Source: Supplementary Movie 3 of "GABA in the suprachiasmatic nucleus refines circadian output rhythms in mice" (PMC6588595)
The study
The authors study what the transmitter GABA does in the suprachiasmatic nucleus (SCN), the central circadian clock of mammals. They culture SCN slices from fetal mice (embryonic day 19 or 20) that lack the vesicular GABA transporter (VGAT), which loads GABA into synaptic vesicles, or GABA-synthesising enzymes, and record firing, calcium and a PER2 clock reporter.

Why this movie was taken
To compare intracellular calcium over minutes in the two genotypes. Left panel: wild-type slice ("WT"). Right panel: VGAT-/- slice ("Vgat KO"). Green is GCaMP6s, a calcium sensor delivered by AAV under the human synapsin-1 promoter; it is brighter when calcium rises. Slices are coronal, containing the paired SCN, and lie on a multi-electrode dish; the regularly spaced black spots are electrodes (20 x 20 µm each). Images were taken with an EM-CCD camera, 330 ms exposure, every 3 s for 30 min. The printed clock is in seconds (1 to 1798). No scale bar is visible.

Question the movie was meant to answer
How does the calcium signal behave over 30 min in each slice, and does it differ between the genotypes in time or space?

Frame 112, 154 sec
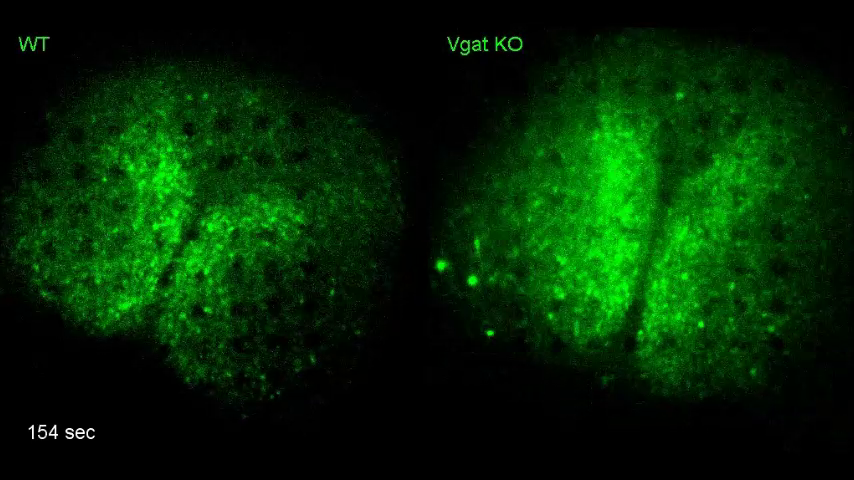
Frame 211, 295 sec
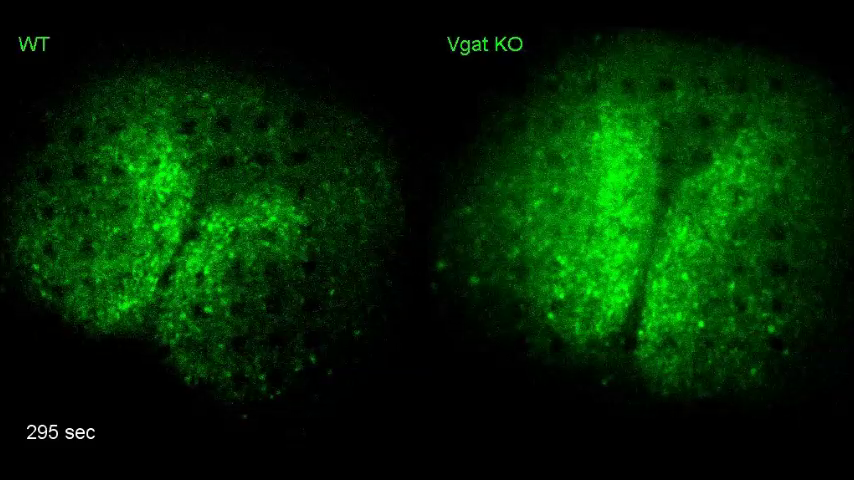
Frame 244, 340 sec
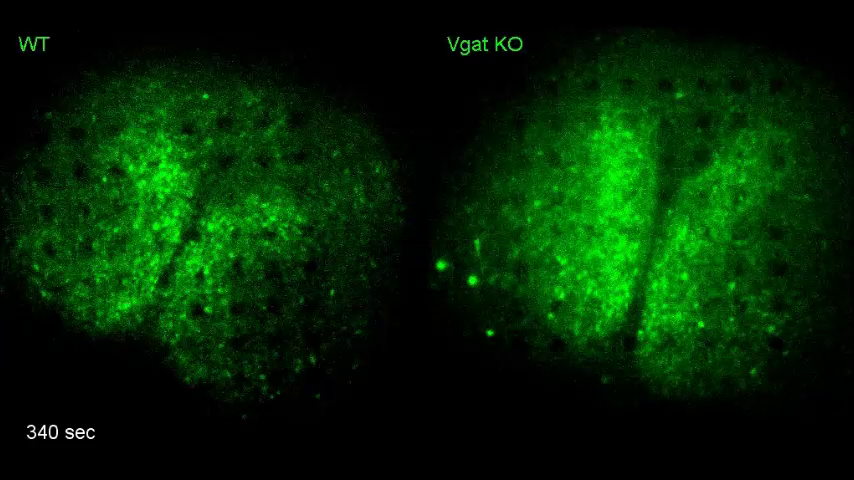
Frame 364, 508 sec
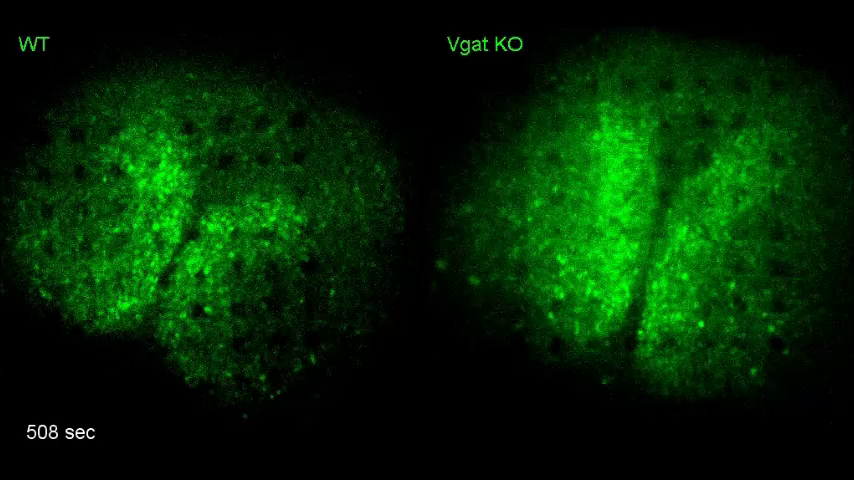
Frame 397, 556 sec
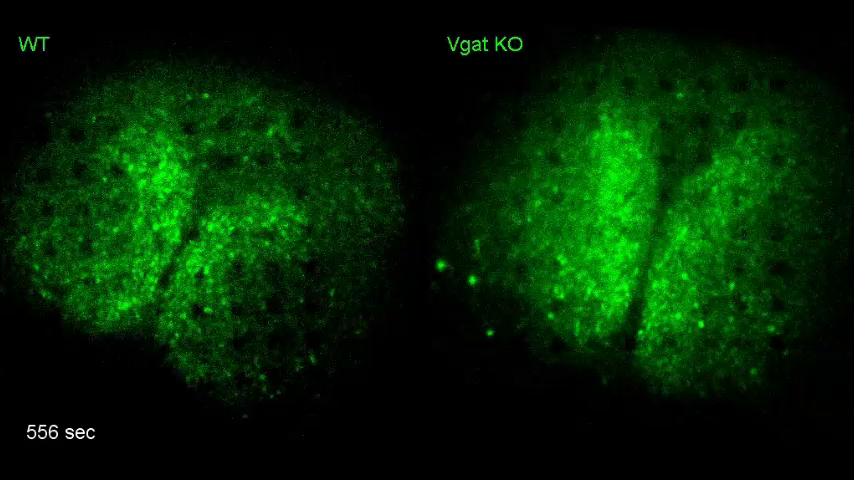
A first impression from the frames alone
Chance of full ignition does not rise with time since the last surge: early and late first attempts fail, while those at 135-138 s succeed. Seen in frames, using the times in my notes: the first visible event after each surge comes at about 117, 120, 132, 135, 138, 138, 159, 168 and 192 s. Only the three at 135-138 s are full surges; the earlier and the later ones stall. Intervals with no stalled rise are the shortest (135-138 s), one or two give 162-213 s, three gives 198 s and four gives 267 s. Inference: simple slow recovery followed by ever easier ignition does not fit. A failed attempt may itself use up vesicles or activate potassium currents and so postpone the surge. Alternatively, a third variable, such as the excitability of a trigger group, decides. Longer gaps also leave more room for failures, so the count correlation alone is weak; the failure of late first attempts is the stronger point.

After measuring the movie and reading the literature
Skipped images created most late failed first attempts
In one brain-clock slice unable to release GABA normally, small calcium rises do come between the big surges, but three of the nine rises called the first after a surge were not first, because images are missing from the frames we had, and what remains fits ordinary recovery plus chance without proving it.

What cannot be done comes first: the frames supplied hold 429 of the movie's 600 images, so they cannot certify which event came first after a surge, and one slice with nine intervals cannot settle how success depends on time.

When synaptic release of GABA is removed, the fetal clock tissue fires together every two to three minutes. Between surges it makes smaller synchronous calcium rises that die within seconds. The first reader argued that success does not grow with waiting time, because first attempts at 159, 168 and 192 s stalled while those at 135-138 s ignited.

The events are real. Ten surges and fourteen smaller rises stand far above noise in the mutant slice and are absent from the wild-type one. From these frames the reader's list is reproduced.

But three of the nine 'first' events were not first. A stalled rise is almost gone by the next kept image (7 of 7). The authors' trace of this recording, Fig. 4f, shows rises near 4.7, 7.2 and 24.9 min that fit missing images. The movie holds matching faint tails, though their strength depends on the background chosen: 0 of 175 quiet frames match two of them in one version, 1 to 12 of 281 match the three in another. The figure carries the point. The 192 s attempt was preceded by one at about 108 s, the 159 s one by one at about 144 s, and the 132 s one by one at about 84 s.

After correction, 0 of 4 first attempts succeed before 125 s and 3 of 5 from 132 s. Over all events, 0 of 6 succeed before 130 s and 9 of 18 later. The rise is not significant (p = 0.08) and, beyond 130 s, success does not rise (AUC 0.44-0.46). To that extent the reader is right; but a refractory period followed by constant chance gives the same picture, as in bicuculline-treated cultures.

The proposed postponement by failed attempts finds no support. Surges are not rarer soon after a stalled rise (5 in 345 s against 4 in 564 s, p = 0.31), and stalled rises leave no consistent baseline dip, whereas surges do. In the authors' firing records short bursts cluster before long ones. The cause is untested.

My inference is that most of the pattern comes from skipped images, and the rest from small numbers. Rescoring all 600 images, or the electrode records, would decide.

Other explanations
1) A failed attempt uses up resources and postpones the surge (first reader): about 6%. The deciding test, evoking sub-threshold rises, cannot be run. Against: beyond 80 s, surges are not rarer within 33 s of a stalled rise than away from one (5 in 345 s against 4 in 564 s; exact p = 0.31, a check, so neither delay nor facilitation is shown). Stalled rises leave no consistent baseline dip: in the 9 rises outside the post-surge period with both sides measured, changes were -1.6 to +2.2 grey levels, 3 down and 6 up. For: the longest interval (267 s) holds the most rises, but a longer gap has more room for them.
2) A hidden third variable, e.g. trigger-group excitability, decides: about 12%. Compatible with the flat 9 of 18 beyond 130 s and the 168 s failure, but so is a constant probability. Seven of seven clear rises share a pattern, so no different site is seen at 3 s resolution.
3) Stalled rises are display, focus or lamp artefacts: under 2%. WT panel does not follow them; they are in Fig. 4f.
4) Constant success after an absolute refractory period versus gradual recovery: cannot be separated here; both are counted in the best explanation.

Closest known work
Nearest: PMC3795681 (opened, passages): cortical cultures in bicuculline; intervals between series of network spikes reasonably described by a Poisson-with-refractory-period model, with synaptic depression, facilitation and slower adaptation. Same: bursts without GABA-A inhibition, refractoriness then chance. Differs: cortex, seconds to tens of seconds, all-or-none events.
PMC6588595 (source, opened): plots the small and large events of this recording; no timing analysis in the passages read.
PMC4641680 (opened, passages): cultured networks and a noisy rate model with synaptic depression give large network spikes alongside smaller 'quasi-orbits' whose sizes correlate with available resources just before onset. Differs: cortical spiking.
PMC7618808 (opened, passages): hypothalamic kisspeptin neurons show near-random 'miniature' synchronisations alongside full ones; the transition is unknown. Differs: GABA not removed genetically, intervals of minutes to hours.
Left as new: nothing established. In 10 or fewer searches no paper tested success against elapsed time in GABA-free SCN, but this movie cannot answer it.

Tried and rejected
Opening this movie's own file and viewing in-between frames failed, so Fig. 4f was used for missing images. A running-median detector left the tails at 433 and 1498 s below its cut-off. A narrow-background version made them look unmatched among 175 frames; a wider one weakened them to 12 and 8 of 281, so my earlier wording was too strong. A check could test 283 s, which a check could not (negative values from neighbouring events). A check failed on syntax; a check entered the 283 s rise as 280 s, a check corrected it, with the same AUC and ranks. Facilitation by stalled rises was rejected (p = 0.31).

